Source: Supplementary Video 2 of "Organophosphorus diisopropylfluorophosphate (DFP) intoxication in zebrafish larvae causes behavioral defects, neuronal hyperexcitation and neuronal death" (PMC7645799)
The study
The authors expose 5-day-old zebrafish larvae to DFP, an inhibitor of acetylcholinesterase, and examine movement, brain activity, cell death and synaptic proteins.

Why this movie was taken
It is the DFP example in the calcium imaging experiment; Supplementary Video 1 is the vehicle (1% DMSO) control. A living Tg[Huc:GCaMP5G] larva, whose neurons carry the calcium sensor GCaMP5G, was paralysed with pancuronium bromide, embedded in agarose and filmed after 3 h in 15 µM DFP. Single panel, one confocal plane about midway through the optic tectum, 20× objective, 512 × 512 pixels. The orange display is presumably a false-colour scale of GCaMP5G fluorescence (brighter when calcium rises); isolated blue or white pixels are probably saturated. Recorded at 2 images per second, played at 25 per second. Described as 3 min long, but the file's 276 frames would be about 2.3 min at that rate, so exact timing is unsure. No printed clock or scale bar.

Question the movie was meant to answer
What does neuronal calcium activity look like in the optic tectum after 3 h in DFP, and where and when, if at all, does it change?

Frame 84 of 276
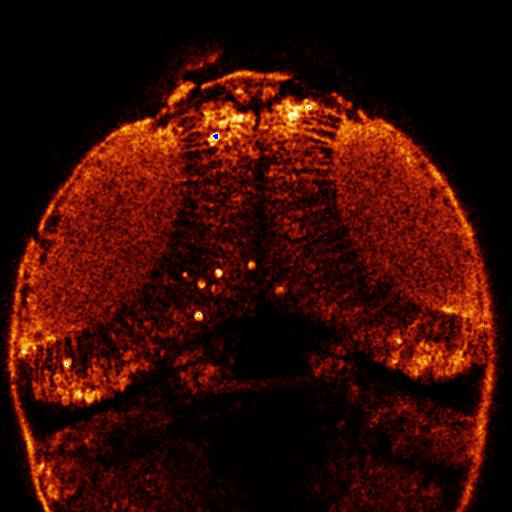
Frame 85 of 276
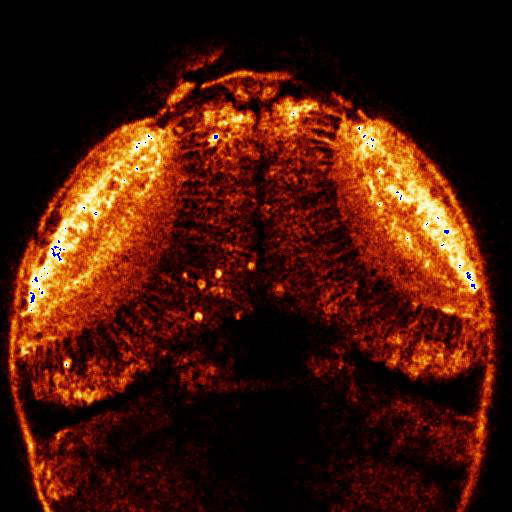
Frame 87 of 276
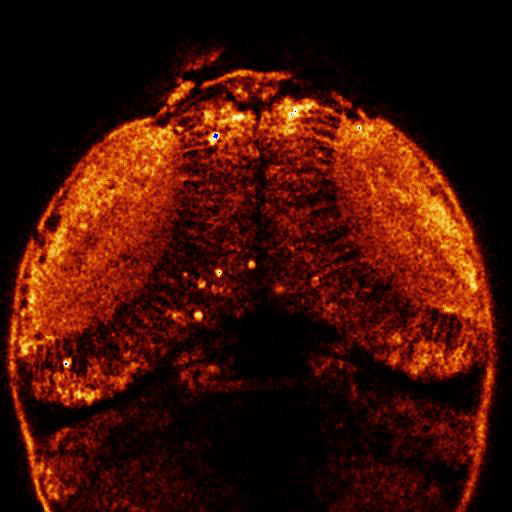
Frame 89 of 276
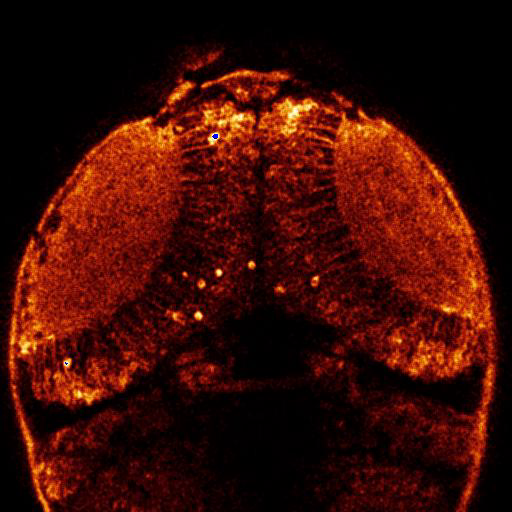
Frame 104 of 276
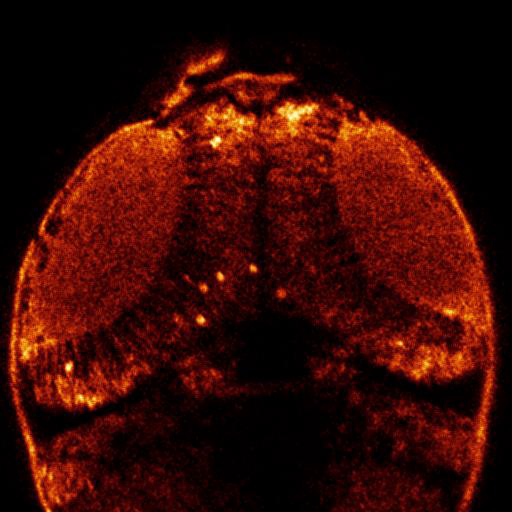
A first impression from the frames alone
Large bilateral volley starts in both lobes within one frame and ends without becoming a sustained discharge. Seen: both neuropils are at rest at 84 and near maximal at 85. They are clearly lower at 87 and near baseline by about 94, with many periventricular somata and processes joining in. The notes report no bilateral volley in the vehicle movie. Established: DFP blocks acetylcholinesterase, and most retinal axons end superficially in tectum. Inference: a shared burst of retinal or central input, possibly amplified by spared acetylcholine, is cut short by inhibition, transmitter depletion or the end of the input. It is interictal-like in shape. A stray light change reaching both eyes could look the same, and one larva cannot assign it to DFP.

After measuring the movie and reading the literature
Brief two-sided tectal burst after DFP
In one DFP-exposed fish larva both visual brain lobes light up together for about four seconds, most strongly in their outer layer; the paper already shows this event as its example of seizure-like activity, and nothing in how it fades calls for a special shut-off.

The event is real. Both tectal neuropils are at rest at frame 84, rise to dF/F 1.42 (left) and 1.65 (right) at 85, fall to 0.64/0.77 by 87 and are back by 94. The fish shifts by at most 0.4 px and no frame repeats. Nearly the whole of each neuropil takes part, the outer zone most: it beats the middle zone in 11 of 11 strips on the left and 10 of 10 on the right. An inner second band is visible but holds in only 7 of 10 and 5 of 8 strips. Periventricular cells join modestly, with cell-sized peaks going from 10-20 to about 50. Hindbrain and posterior cells hardly change.

One weaker event, at frame 248, has the same map (correlation 0.87-0.88), so the description rests on 2 events in one larva. It is absent from the single vehicle movie, where the largest two-lobe event is under 0.09. Against exclusivity, the paper's vehicle snapshot, Fig. 3c, shows weaker layered brightening in both lobes.

The interpretation is partly supported. A shared burst of input fits; a retinal origin is inferred from depth alone, and torus longitudinalis feedback is another normal bilateral route. The idea that something cuts the discharge short gains no support: its time constant (1.0-1.1 s) is longer than those of 5 local events in this larva (0.46-0.84 s) and at or just above those of 6 in the vehicle larva (0.58-1.01 s). It may simply be a brief burst followed by sensor decay. Cholinergic amplification is untested. So is a light change, which stays a serious rival: flash responses elsewhere peak in the first 750 ms frame and last 2.6-3.65 s, though they are far smaller. Retinal waves are too early and too slow.

The paper already has it. Fig. 3d, labelled seizure, appears to be this larva in this event, best matching frame 86 by eye. Arrow d in Fig. 3f marks a narrow spike of about 0.35-0.4, and the paper's own measure gives 0.444 at 85 and 0.364 at 86. That trace shows dozens of tall, narrow spikes; Fig. 3g,h give amplitude and frequency for 4 DFP and 3 vehicle larvae. The text places transients mostly in the neuropil. Layers and symmetry are visible in print but undescribed. Synchronous events of this kind are known in other zebrafish seizure models.

What remains is whether these transients are input volleys to the visual layers or part of a wider seizure. Recording in darkness or without eyes would tell.

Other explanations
(1) A light change reaching both eyes, perhaps with a response enlarged by DFP (about 25%, overlaps with the best reading). For: two eyes at once, outer layer, same map twice, 4 s; in PMC4548223 flash responses in tectal neuropil peaked in the first 750 ms frame and lasted 2.6-3.65 s, with no significant cell-layer response. Against: those responses were only 2-4% (other sensor), the cell layer here does rise, and tall spikes in Fig. 3f begin only after about 1 h in DFP and are much rarer and smaller in vehicle. Background outside the fish barely changes, but that is weak, as a filtered detector misses most room light. (2) Generalized brain seizure seen only in part (about 10%): the paper's term; little spread outside tectum, but a single plane with dim hindbrain could miss it. (3) Developmental retinal wave (<5%): 66-84 hpf and about 21 s long (PMC5025778). (4) Motion or focus (<2%): shift at most 0.4 px; the real motion frame, 185, shifts 6.9 px and looks different. (5) Active termination: no support from decay.

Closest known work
Nearest: PMC7645799 (source, opened), same event and class; no description of layers, symmetry or decay. PMC6829503 (passages opened): same lab, scn1Lab fish, synchronous calcium events matching tectal field-potential bursts; genetic cause, no layers. PMC6424556 (passages opened): PTZ, recurrent synchronous transients in all major regions, 1-2 per min; spreads outside tectum. PMC7140665 (passages opened): local interictal-like versus generalized events in PTZ and kcnj10a fish; other regions. PMC4548223 (passages opened): flash responses of tectal neuropil, similar time course, far smaller. PMC8788132 (passages opened): luminance input and binocular drive through torus longitudinalis, a normal route to a bilateral response. PMC5025778 (passages opened): retinal waves, earlier and slower. PMC9332153 (passages opened): same lab, DFP, refers to earlier imaging. PMC11054284 (abstract only): alpha4 nicotinic receptor needed for organophosphate hyperexcitability in mice. Left as new: only the description of outer-layer weighting and shared map in 2 events of one larva.

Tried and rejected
A firm two-band claim: narrowed, since the inner band beats the middle zone in only 7 of 10 and 5 of 8 strips at 85, and 6 of 10 and 4 of 8 at 248. Equal decay with local events: corrected, the frame-85 volley is slower than all 5 local events in this larva and at or just above the top of the vehicle range. Precursor at frame 82 (L 0.15): map unlike 85 (0.01 L, 0.11 R), common kind of patch. Frame 68 (0.19 in both lobes): a deeper patch, map correlation -0.10 and 0.13, a different type. Frame 185: mixed with 6.9 px motion. Sub-frame onset from raster rows: row ratios are flat, but scan direction and line rate are unknown, so no bound claimed. Periventricular rise as pure glow: disfavoured, as it does not fall with distance from neuropil (0.026 at 8-15 px, 0.030 at 40-60 px; outside tissue 0.001-0.004), though out-of-focus light from above or below is not excluded. Vehicle frame 46 layering: too weak to call.

